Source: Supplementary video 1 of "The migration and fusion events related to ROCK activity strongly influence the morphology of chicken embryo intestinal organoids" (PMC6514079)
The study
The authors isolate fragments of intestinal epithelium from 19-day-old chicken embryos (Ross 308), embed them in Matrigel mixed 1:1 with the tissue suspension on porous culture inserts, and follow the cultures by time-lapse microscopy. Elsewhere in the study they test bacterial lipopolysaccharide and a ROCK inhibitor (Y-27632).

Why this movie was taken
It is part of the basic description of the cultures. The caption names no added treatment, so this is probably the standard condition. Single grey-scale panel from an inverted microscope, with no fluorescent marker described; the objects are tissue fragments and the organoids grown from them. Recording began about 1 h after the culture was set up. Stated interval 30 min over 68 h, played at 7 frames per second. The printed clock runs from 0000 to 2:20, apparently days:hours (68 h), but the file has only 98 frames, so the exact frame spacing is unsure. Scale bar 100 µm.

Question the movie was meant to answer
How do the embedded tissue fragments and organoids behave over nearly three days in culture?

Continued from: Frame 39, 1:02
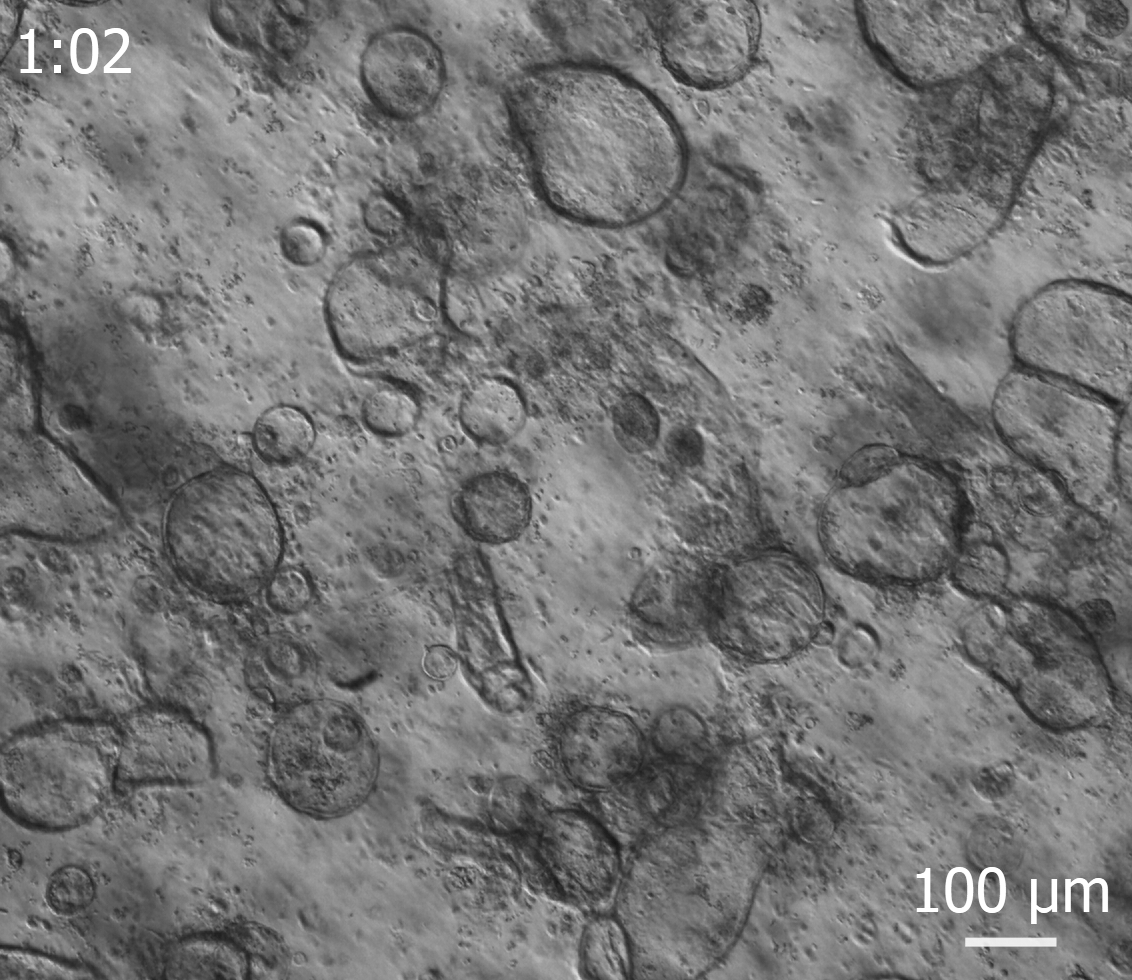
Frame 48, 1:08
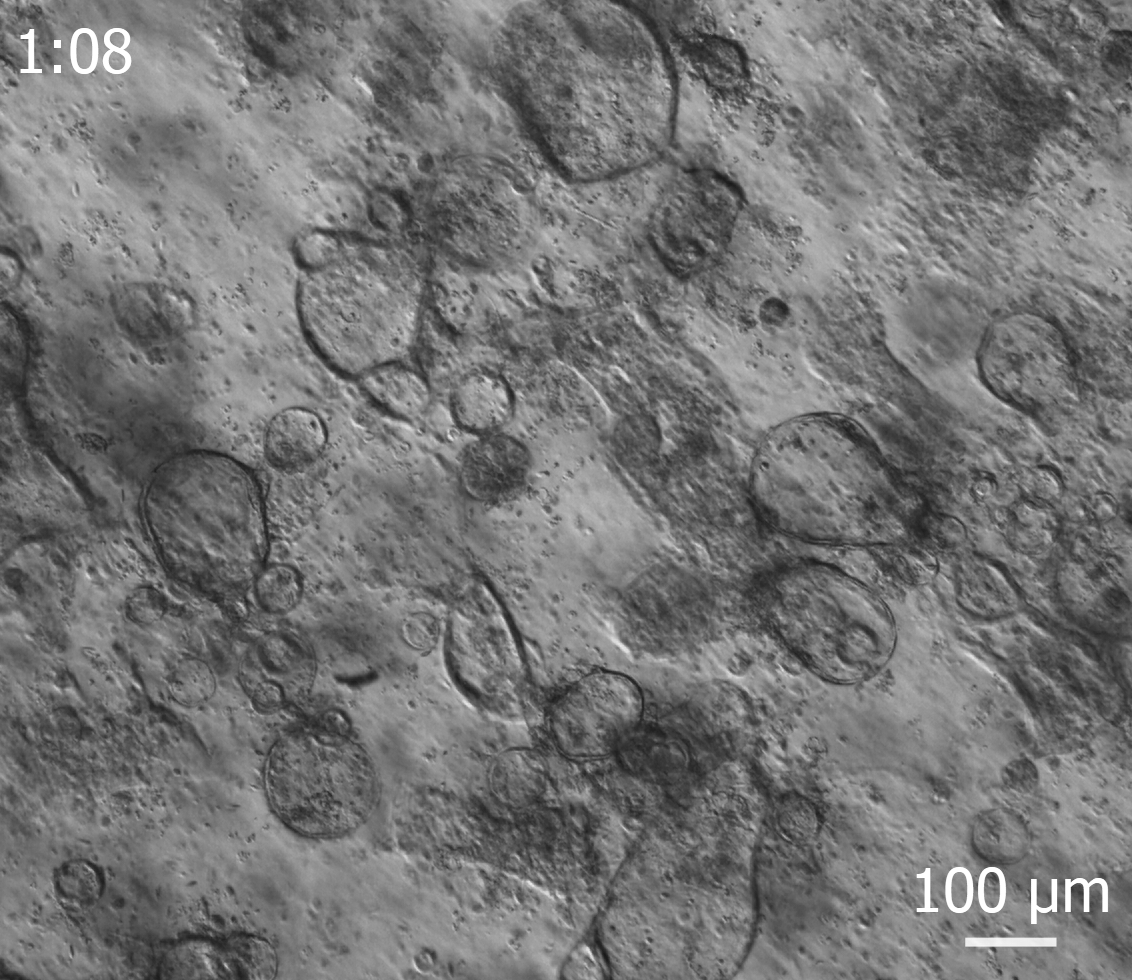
The culture now turns from net growth toward collapse, with several large cysts lost between about 1:04 and 1:07. At right, one of the paired cysts fades at 1:04 and is gone by 1:05; the shared wall stays behind as its partner's outer wall, so their lumens never visibly joined, and the partner then shrinks. The lobed sac below turns granular by 1:06. At lower left, a partition opens by 1:03, yet the joined sac goes from a sharp wall to granular cells between 1:06 and 1:07. Two of the largest sacs, toward the upper right, fade over the same hour, leaving a dense aggregate in a granular sheet. A cyst at the top shrinks to a dense, dark body. Losses this abrupt, beside neighbours that stay sharp, favour rupture or opening into sheets over a focus shift. Luminal pressure or traction probably overstretches the thin walls.

Survivors keep fusing. The left sac's last partition fades by 1:04, leaving one sac over 100 µm wide, and the separated tube widens into a spindle-shaped cyst whose inner partition is lost by about 1:07. Right of centre, a lens-shaped compartment flattens into its large cyst, and a small cyst enters its neighbour's outline, either internalised or overlapping. Small cysts also join the left sac. The small dark pair blurs into surrounding tissue.

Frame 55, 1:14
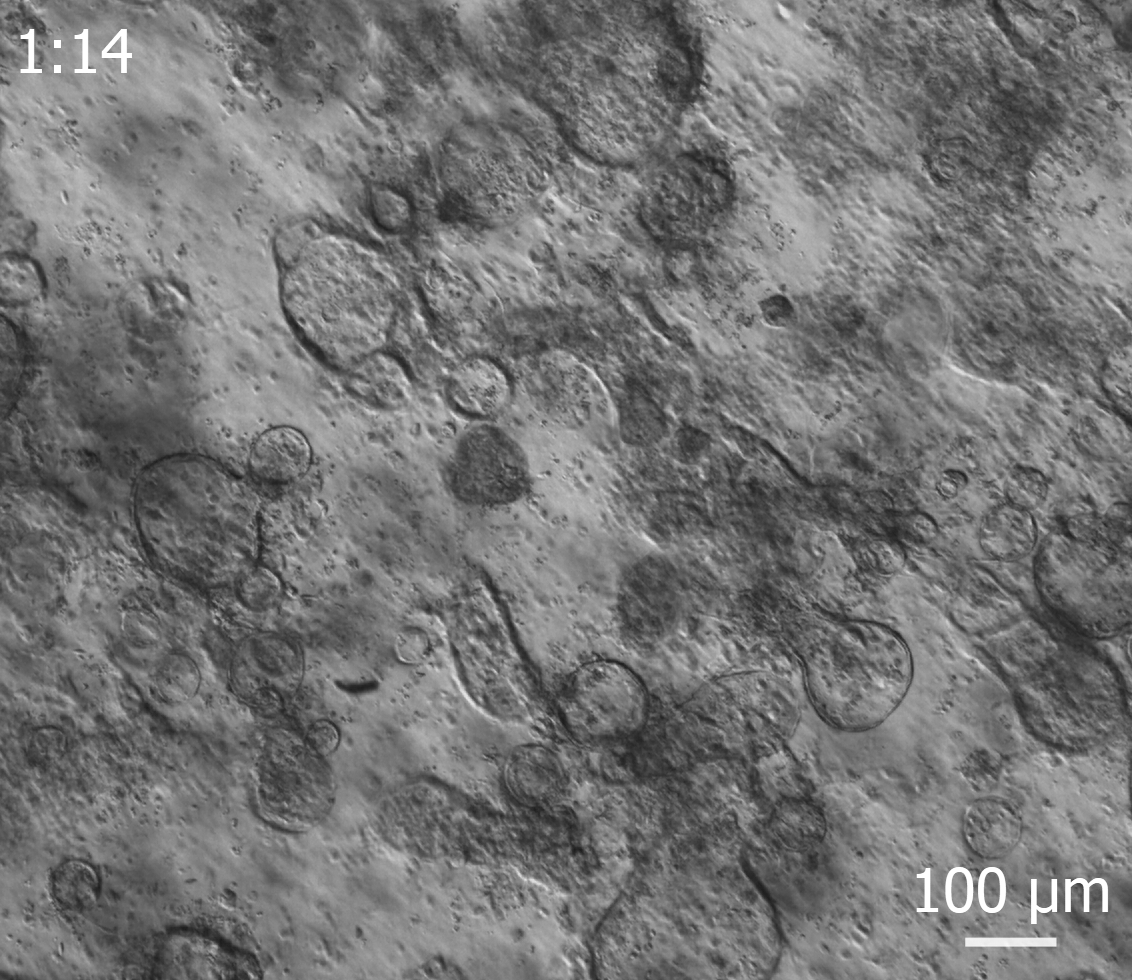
Cyst loss now looks like two processes, a slow deflation and then a sudden opening. The large cyst right of centre shrinks from about 170 to 125 µm over some four hours while its wall thickens and draws toward a dense anchor. By 1:13 only an open arch remains, and by 1:14 a cord beside granular tissue. A leak that lets actomyosin contract the relaxed wall, or cell-generated traction that finally tears it, would fit. The surviving wall suggests opening and retraction, perhaps with spreading into sheets, more than bursting.

The survivor of the neighbouring pair follows the same order: already smaller than at 1:05, it holds at a little over 100 µm until 1:11, then its wall fades at 1:12. At the top, the largest organoid's smooth wall turns ragged within the last hour, and the lower-left cyst condenses into a smaller, denser body.

Not all cysts fail: the one below the collapse rounds at its free end as its other end blends into granular tissue. Its inner vesicle is no longer distinct, possibly merged. The granular lobed body at right regains a visible outline. At left, a small cyst now abuts its larger neighbour.

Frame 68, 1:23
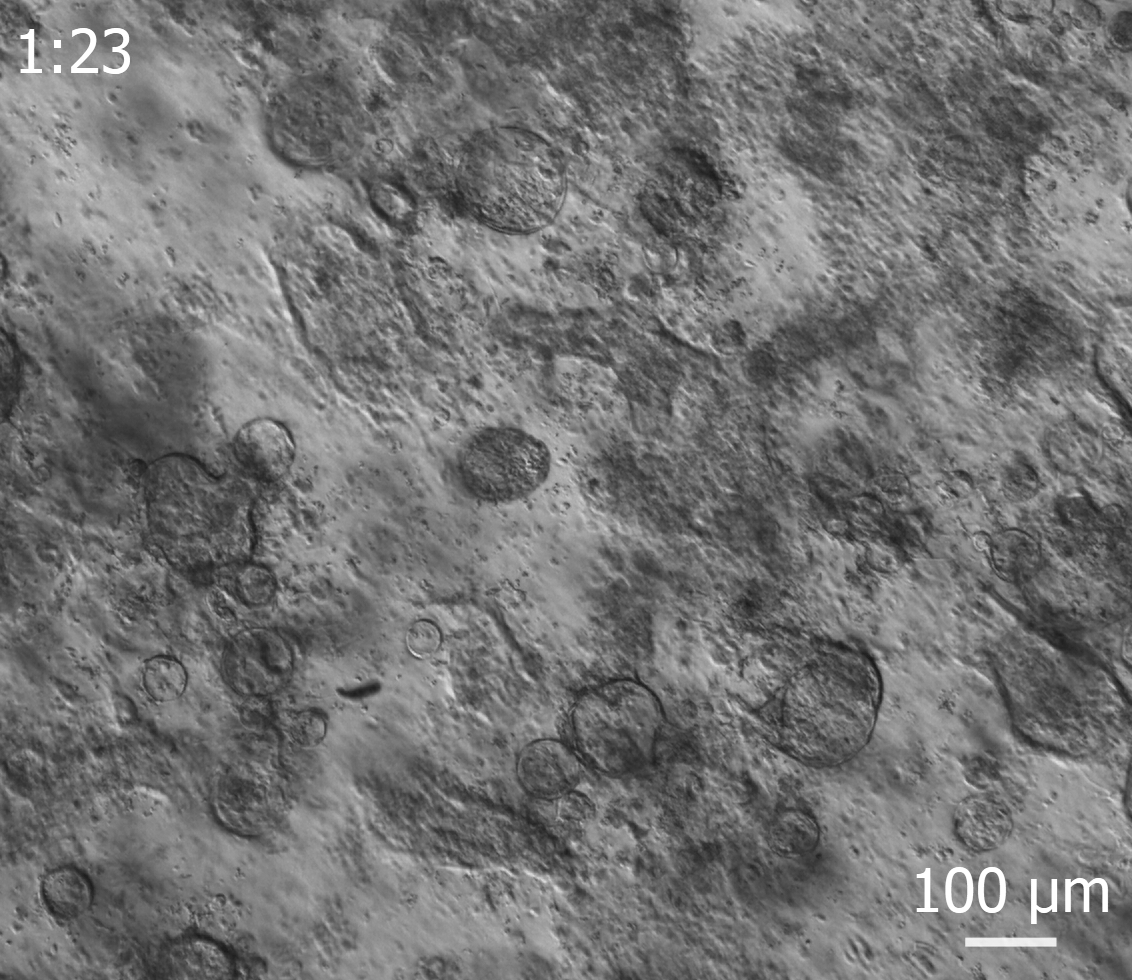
Cyst loss now dominates, and the larger organoids are hit hardest. The largest organoid at the top and the big cyst at the lower edge lose their remaining outlines by 1:17. The sac left of centre opens more slowly, its smooth wall turning ragged by 1:19 and ending as a partial edge around granular cells. The large cyst at the right edge fails late: folds appear inside it at 1:21, and by 1:23 only a faint lower outline remains. Many smaller cysts persist, as expected if wall tension rises with radius at a given pressure, although one small cyst beside the sac also disappears by 1:19. Granular tissue broadens through the centre, probably released epithelium or fibroblasts, which are known to spread from chick organoids in Matrigel (PMC6021282); dying cells could contribute.

At lower right, two cysts abut across a flat wall at 1:15, then one narrows to a crescent around the other, whose own rounded outline persists inside the shared contour to 1:23. That looks like wrapping or overlap, without joining of the lumens. Near the top, a granular body whose faint rounded outline was already visible sharpens into a clear-walled cyst about 120 µm wide, so it has probably moved into focus more than newly cleared. The dense central body smooths into an oval without an evident lumen.

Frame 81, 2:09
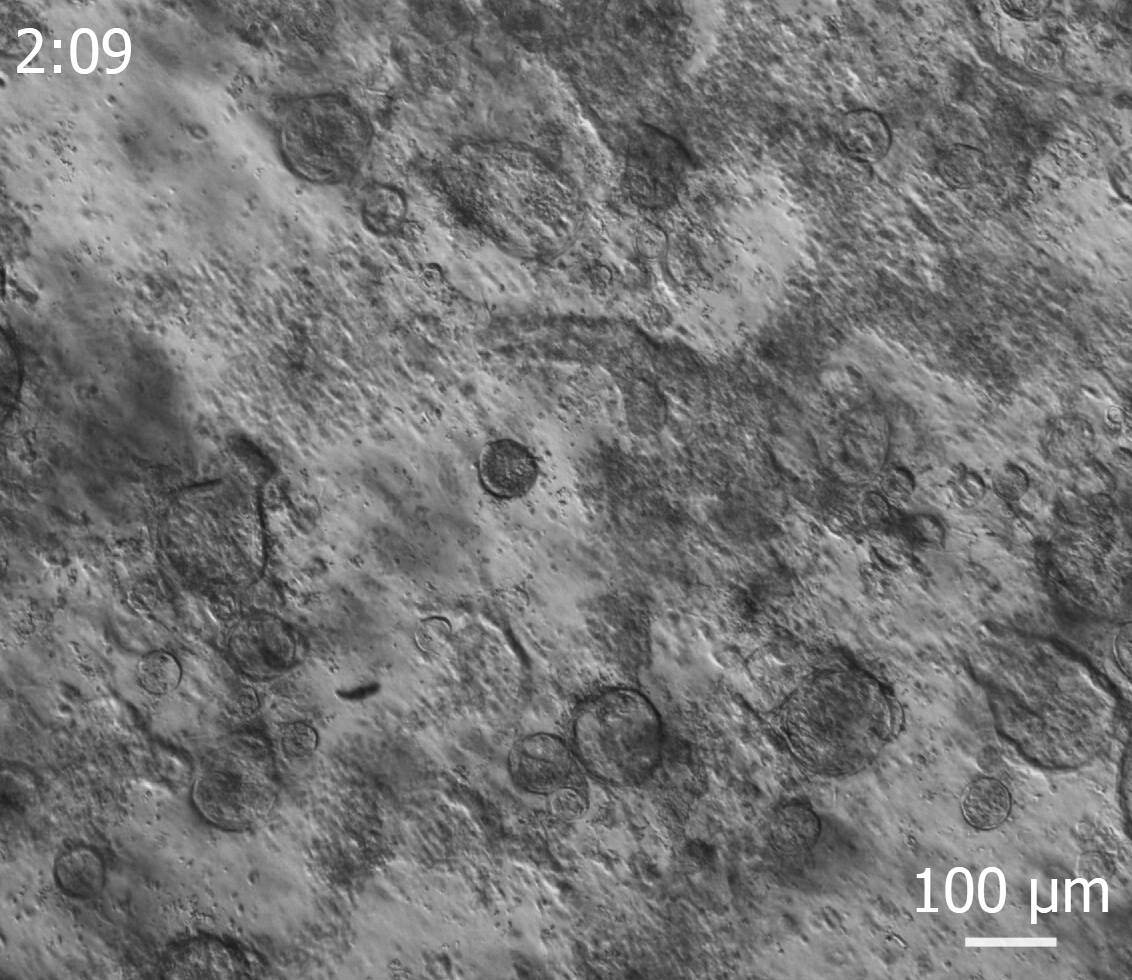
Loss of large cysts continues but slows, while the survivors contract or round up. The clear-walled cyst near the top holds an outline until about 2:06, then becomes a granular oval about 165 µm long by 2:09; partial deflation, opening or a shift out of focus would each fit. A small cyst beside the large cyst at left is already gone by 2:01, leaving a dense remnant, so small size is not full protection.

The dense central body changes size in both directions: its mean diameter falls from about 95 to 80 µm by 2:01, rises to about 90 by 2:05, then drops to about 70 by 2:09. Actomyosin contraction and fluid exchange could explain a reversible change better than shedding of dying cells, which may still contribute to the last step; no lumen is evident.

The abutting pair at lower centre stays separate, its larger cyst smoothing an indented wall into a sphere, as continued luminal pressure would produce. The wrapped pair to its right turns darker and ragged. A small cyst emerges from granular tissue at upper right, newly formed or newly in focus. Central granular tissue draws a smooth arched edge, suggesting spread cells under shared tension.

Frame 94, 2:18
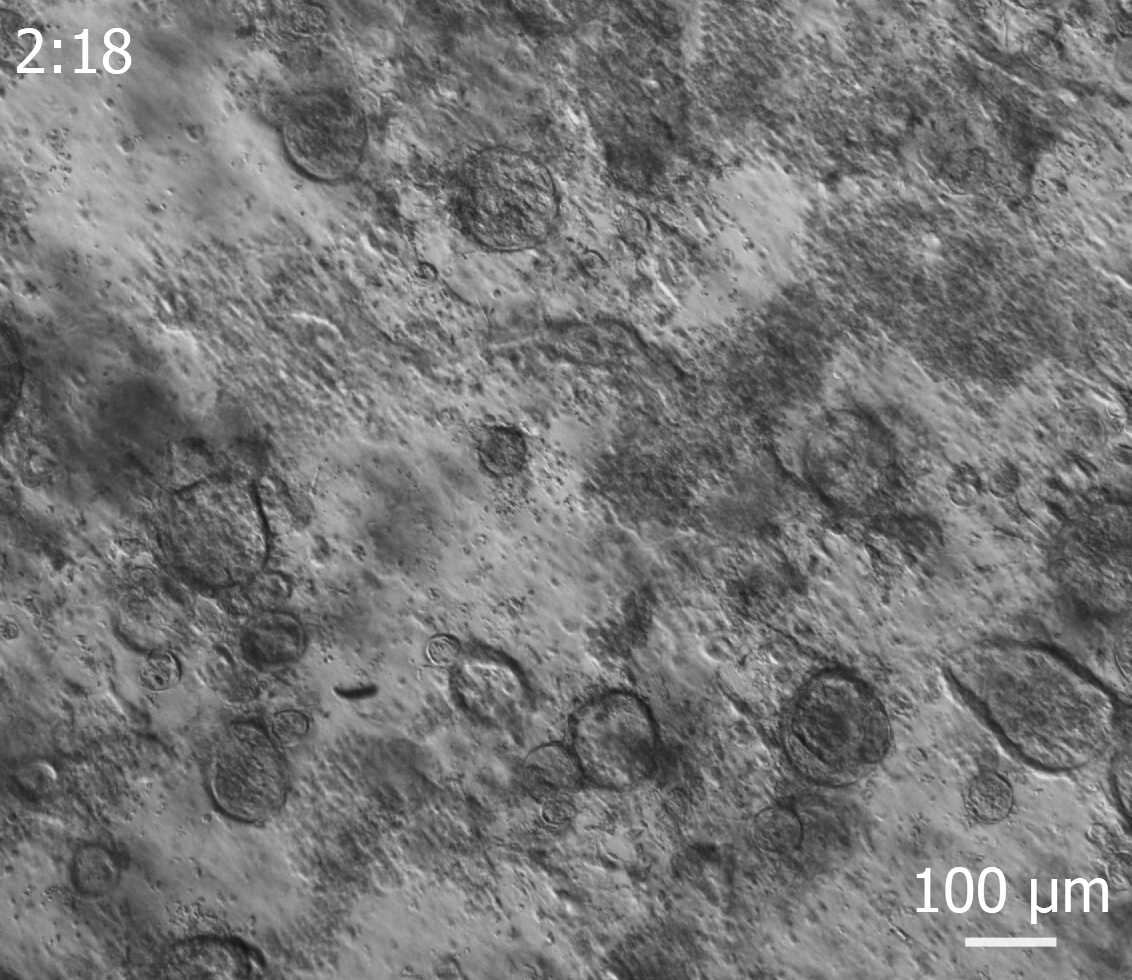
Several bodies that looked opened or disordered now regain rounded outlines, so loss of a clear cyst was not always final. The granular oval near the top contracts from about 165 µm long to a rimmed sphere about 110 µm wide, fitting partial deflation with a surviving wall. At lower centre, a loose arc of wall becomes a small closed cyst by about 2:13, and a ring emerges from granular tissue right of centre. Surviving epithelium probably reseals its junctions and rounds under actomyosin tension, although changes in focus could contribute.

The wrapped pair at lower right also tightens, into concentric contours around a dark core, as expected if one cyst lies within or over the other, with shed cells or folded wall inside. Decline continues elsewhere: the dense central sphere shrinks to about 60 µm, with a ragged edge and loose cells around it, favouring cell shedding, and two small cysts fade near the top. The abutting pair remains unfused.

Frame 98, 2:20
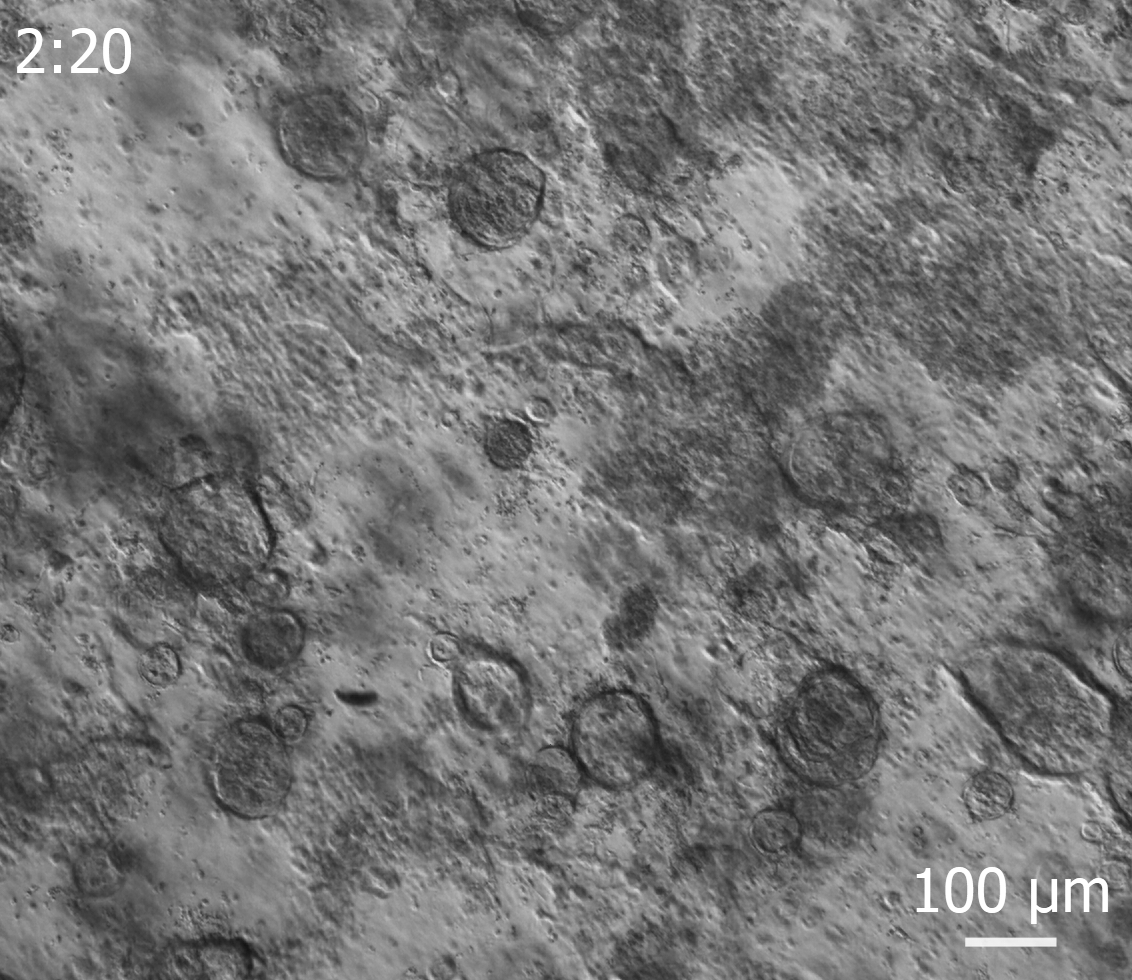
The culture ends with surviving epithelium still closing and contracting, while a few small cysts continue to fail. Near the top, the rimmed sphere tightens from about 115 to 105 µm and its wall sharpens, supporting recovery after partial deflation over terminal opening. At lower centre, the re-formed cyst completes more of its wall, and a small cyst below the concentric body gains a closed, round outline. The loose dark mass between them condenses, probably by actomyosin contraction. The dense central sphere shrinks only slightly, with loose cells left beside it, consistent with shedding slowing.

At lower left, two small cysts blur within the final frame or two, too late to separate collapse from a focus change. The abutting pair keeps its partition, so prolonged contact alone does not ensure fusion.

Over nearly three days, fragments moved, joined and inflated, but many large cysts did not last. Which survivors contain proliferating stem cells remains unknown without markers.

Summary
Embedded pieces of chick intestinal epithelium moved, joined, sealed into hollow cysts and then lost many of the largest. At 0000 they were mostly compact, separate fragments. By 02–07 neighbours had converged over tens of micrometres, probably by pulling on the gel with actomyosin, and some merged while other contacts broke; typical tissue movement per frame was about halved after 07. From about 10 many cleared and swelled; one sphere roughly tripled its volume by 15, too fast for division alone, so fluid secretion into a sealed lumen is likely. Joined cysts kept partitions that later opened, as in the largest organoid by 19 and a neighbouring sac by 1:04. Cells trailing one migrating sphere formed a separate tubular cyst by 1:02.

Several large cysts were lost within about three hours, 1:04–1:07, and more deflated or opened until 1:23 while granular tissue spread between them. Between 2:09 and 2:20 some disordered bodies regained rounded walls, while others shrank or faded. The likely sequence is adhesion, fluid-driven inflation, then failure when wall tension or traction exceeded what the epithelium could hold. No marker shows secretion, force or cell death directly.

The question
The movie answers this partly: behaviour is clear, mechanism and cell fate are not. Fragments and organoids are motile, touch and often fuse, first as tissue (02–07) and later as shared lumens (15–19, and less certainly by 1:04). Fusion is not inevitable: the sausage-shaped fragment swung away from its neighbour at 07, the paired cysts at right kept their shared wall until one was lost at 1:05, two cysts at lower right wrapped or overlapped without visibly sharing a lumen, and an abutting pair kept its partition to 2:20. Hollow organoids are most prominent around 1:02, but many large ones are gone by 1:23, and the 2:20 survivors are mostly small, some contracted or re-formed. One field and one focal plane leave some joins and losses ambiguous, and proliferation, stem cells and death cannot be identified.

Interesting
1. Lumens joined hours after the walls met, or never. In MDCK cysts, neighbouring lumens fuse by breaking the junctions between them under pressure (PMC12238380); septa here may open that way, and in the flask the wall came free at one end and shortened. I am fairly sure of the delay, unsure of the cause. Image ZO-1, E-cadherin and F-actin live in three dimensions, and block myosin or apoptosis.

2. Large cysts failed most conspicuously as granular tissue spread, yet some deflated bodies rounded again. This could reflect tension rising with radius, opening into sheets, or pulling by the myofibroblasts known to grow out of chick organoids in Matrigel (PMC6021282). Collapse is not inevitable: in the untreated panel of the study's treatment movie, two large cysts still stand at 1:20. The losses are clear; the size effect and the recoveries are only moderately certain because focus matters. Track volumes by confocal imaging, stain for EpCAM, vimentin and death markers, and block chloride secretion.

3. Whole fragments travelled far, one sphere about 140 µm between 10 and 15, trailing cells. Traction through the gel probably guides encounters, but gel flow is possible. In the study's Y-27632 panel cysts stay small and mostly separate to 1:20, which fits a role for contractility, but it is one field with fewer fragments. Movement is certain, its cause is not. Embed beads to map gel strain, vary stiffness, and track fragments under ROCK or integrin blockade at matched density.

